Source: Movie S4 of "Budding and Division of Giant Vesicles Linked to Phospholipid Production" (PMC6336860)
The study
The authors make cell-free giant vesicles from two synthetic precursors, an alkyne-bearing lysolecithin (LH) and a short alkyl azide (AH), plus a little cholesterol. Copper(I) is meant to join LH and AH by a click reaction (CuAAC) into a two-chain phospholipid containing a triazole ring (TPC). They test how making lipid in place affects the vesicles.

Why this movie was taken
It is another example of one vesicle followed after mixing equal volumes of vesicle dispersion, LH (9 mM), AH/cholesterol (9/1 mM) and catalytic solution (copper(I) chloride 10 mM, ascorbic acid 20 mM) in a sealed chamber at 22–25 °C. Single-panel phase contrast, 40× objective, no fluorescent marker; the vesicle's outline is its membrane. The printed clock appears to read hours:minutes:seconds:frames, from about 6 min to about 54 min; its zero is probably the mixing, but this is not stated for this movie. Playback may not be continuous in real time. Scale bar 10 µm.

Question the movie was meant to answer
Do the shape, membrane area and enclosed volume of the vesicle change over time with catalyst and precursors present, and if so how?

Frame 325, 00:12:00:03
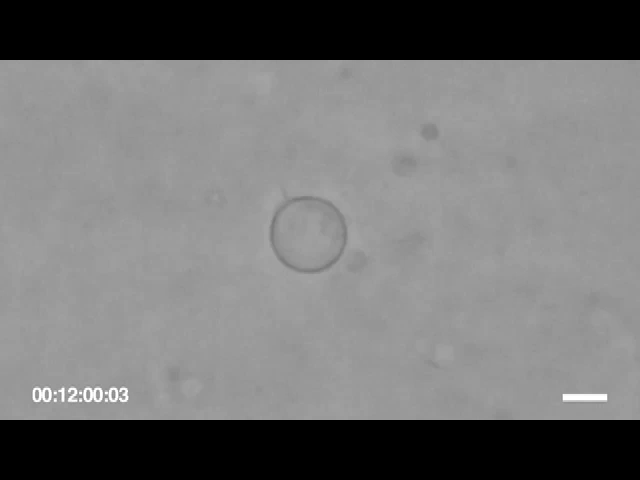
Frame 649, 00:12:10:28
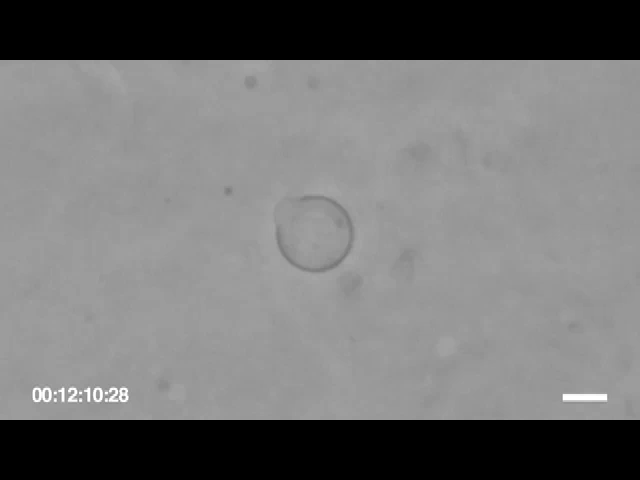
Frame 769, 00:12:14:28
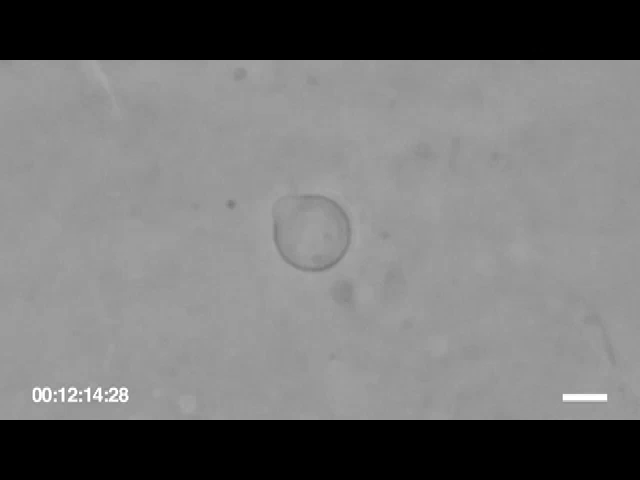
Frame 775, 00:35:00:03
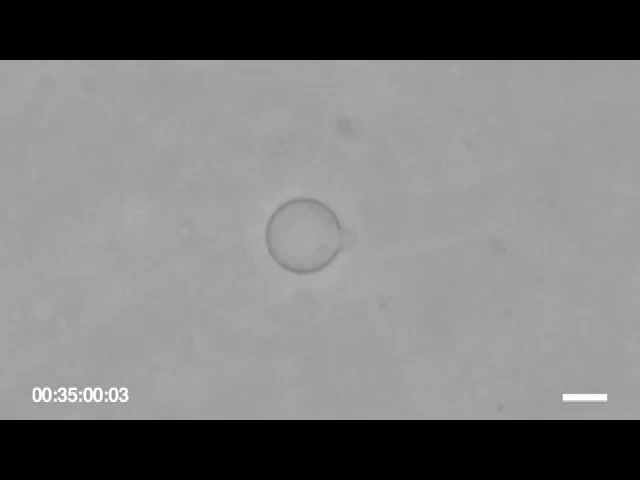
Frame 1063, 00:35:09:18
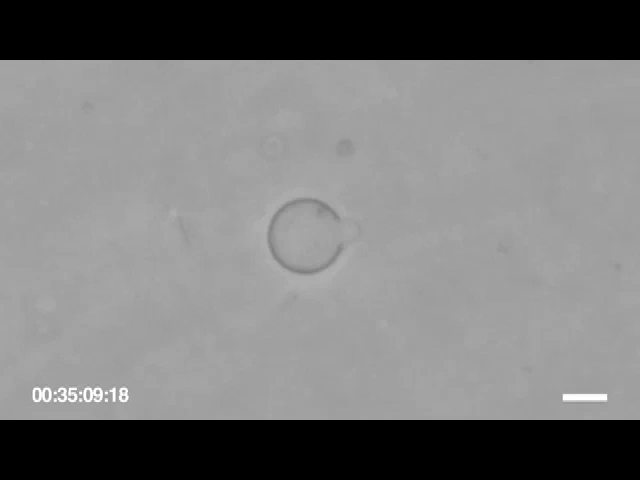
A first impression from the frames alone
The membrane mouth narrows over tens of minutes and then shuts within about a second. Frames: the gap is about 6-7 µm at 12 min, up to 5 µm at 35 min, about 3 µm at 46 min and 2.7 µm at 48:56, then closes between 48:58 and 48:59, while the outgrowth goes from broad cap to nearly spherical bud. Known: simple pores in fluid bilayers usually reseal within milliseconds to seconds, so a hole lasting tens of minutes needs something to hold it open. Inference: the inner bilayer may plug it, or single-chain LH may lower the rim's edge energy. Conversion of LH to two-chain TPC would then raise edge tension and could act as a slow chemical trigger for pinching, a role for the reaction other than adding area. The unseen gaps and vesicle rotation mean that one continuously narrowing mouth is not proven.

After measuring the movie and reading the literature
Bud neck narrows, but sudden closure is doubtful
In one vesicle, the weak stretch of outline under a pale bud is narrower in later clips and disappears in about a second, but it partly comes back seconds later, so the sudden shutting is not established and the rest is the budding and separation the paper already describes.

Two tests came out against the finding. The gap does not stay shut: in the 49:07 clip it is back below threshold in 26 of 52 later frames, with rim minima to 0.44, while bud-free frames of matched rim darkness (20-34) stay at 0.73 or above. And within clips the gap grows with time in 2 of 3. Tests for catalyst dependence, bilayer number and edge tension cannot be run on these movies.

What is seen, in one vesicle: a pale outgrowth sits where the mother's dark outline is interrupted. The interruption is absent in 60 of 60 frames at 6 min and 60 of 60 at 54 min, so it belongs to the bud. Its median width is 7.1 µm late at 12 min (only 2.2-2.3 µm seconds earlier), 3.7 at 35 min, 3.6 then 2.5 at 46 min, and 2.9 then 2.5 at 48:56. It vanishes over about 1.3 s, by 49:00:19. The between-clip ordering survives thresholds of 0.6-0.75, but the gap also varies with bud azimuth in 3 of 3 clips, so rotation contributes. At a threshold of 0.5 it reads closed earlier.

During the fast change the bud's contrast fades first while the mother stays sharp. Dark material then lies farther from the rim, and a faint small body is apart by 54:00. I read a bud leaving focus and separating at some point; the moment of membrane closure is not resolved.

In both other phase movies measured (2 of 2), a similar mouth is later gone with a bud still alongside; neither captures the closing.

The paper describes wide neck, thin neck, disappearance and separation, in 17 of 26 experiments, and explains pale buds by fewer bilayers. Falling neck angle is plotted in Fig. 3, S9, S16 and S17. In Fig. S5 the bud carries less dye than the mother (2 of 2 vesicles), and in S15 dextran fills both, so there the bud is sealed from outside. The nearest outside paper, PMC11267425, shows mixed single- and double-bilayer vesicles of the same outline, whose boundary is cited as costing about a third of a pore edge. No open pore is required.

The chemical-trigger reading is untested and its premise slips: LH already carries a hexynoyl chain besides its long one.

What remains new is a width measurement for one vesicle. Three-dimensional imaging with a calibrated membrane dye, with and without copper, would be needed for more.

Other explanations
1. Rotation or focus alone makes the fast closure. For: bud fades first; the gap varies with azimuth in 3 of 3 clips; the dip returns in 26 of 52 late frames. Against: mother stays sharp; dark material moves outward. About 55% for the one-second event; it does not explain a detached body at 54:00.
2. Hole in the outer bilayer(s), bounded by a three-bilayer junction, inner bilayer bulging through. For: contrast step; stacked membranes in TEM per the text; dye ratio in S5; dye retained in S15; published analogue PMC11267425. Against: nothing here counts bilayers. About 40%, a version of the best explanation.
3. TPC-rich domain and phase boundary (the authors' view). For: compatible with pale buds. Against: no composition map. About 35%, overlapping 2.
4. Edge tension rising as LH becomes TPC triggers pinching. For: none measured. Against: gap grows within 2 of 3 clips; no lasting closure shown; LH is lysolecithin esterified with hexynoic acid (one long, one short chain), not single-chain. About 5%.
5. Separate mouths in unseen intervals. For: azimuth jumps across cuts (about 215°, 5°, 313°, 296°). Against: free rotation explains them. About 10%.

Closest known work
PMC6336860 (opened; source): same neck sequence and pale buds; differs in not timing closure.
PMC11267425 (opened, passages; nearest outside paper): vesicles of a single-bilayer and a double-bilayer spherical segment, no membrane across the plane of intersection, boundary tension cited as about one third of a pore edge. Same outline. Differs: triacylglycerol, no lipid synthesis, no separation in the passages read.
PMC7021675 (opened, passages): curvature-driven neck closure and fission; one vesicle at 7:27, daughters clear by 7:41. Differs: protein-bound unilamellar vesicles.
PMC9224789 (opened, passages): review of budding and division, cites the source. PMC11638963 (opened, passages): fuel-driven budding of multilamellar vesicles. PMC8188222 (abstract only): edge tension and pore closure.
Left as new: only a measured mouth width for one vesicle; the quick closure would be new but is not established.

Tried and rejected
Tests the claim needs. Lasting closure: run, came out against (26 of 52 late frames). Steady narrowing within clips: run, against in 2 of 3 clips. Threshold robustness (0.5-0.75): run; between-clip order survives at 0.6-0.75, but at 0.5 the gap already reads 0 in frames 1400-1466 and 1516-1546, so closure time depends on the threshold. Contrast-independent width: run, failed. Repeat of fast closure: not testable in S1/S2 (cuts). No-copper movie, bilayer count, edge tension, composition: cannot be run with these data. S1 fits after frame 2122 and S4 fits near frame 2256 were unusable. Searches for peeling, long-lived pores and inner-vesicle escape gave only PMC11267425 as a close structural match.

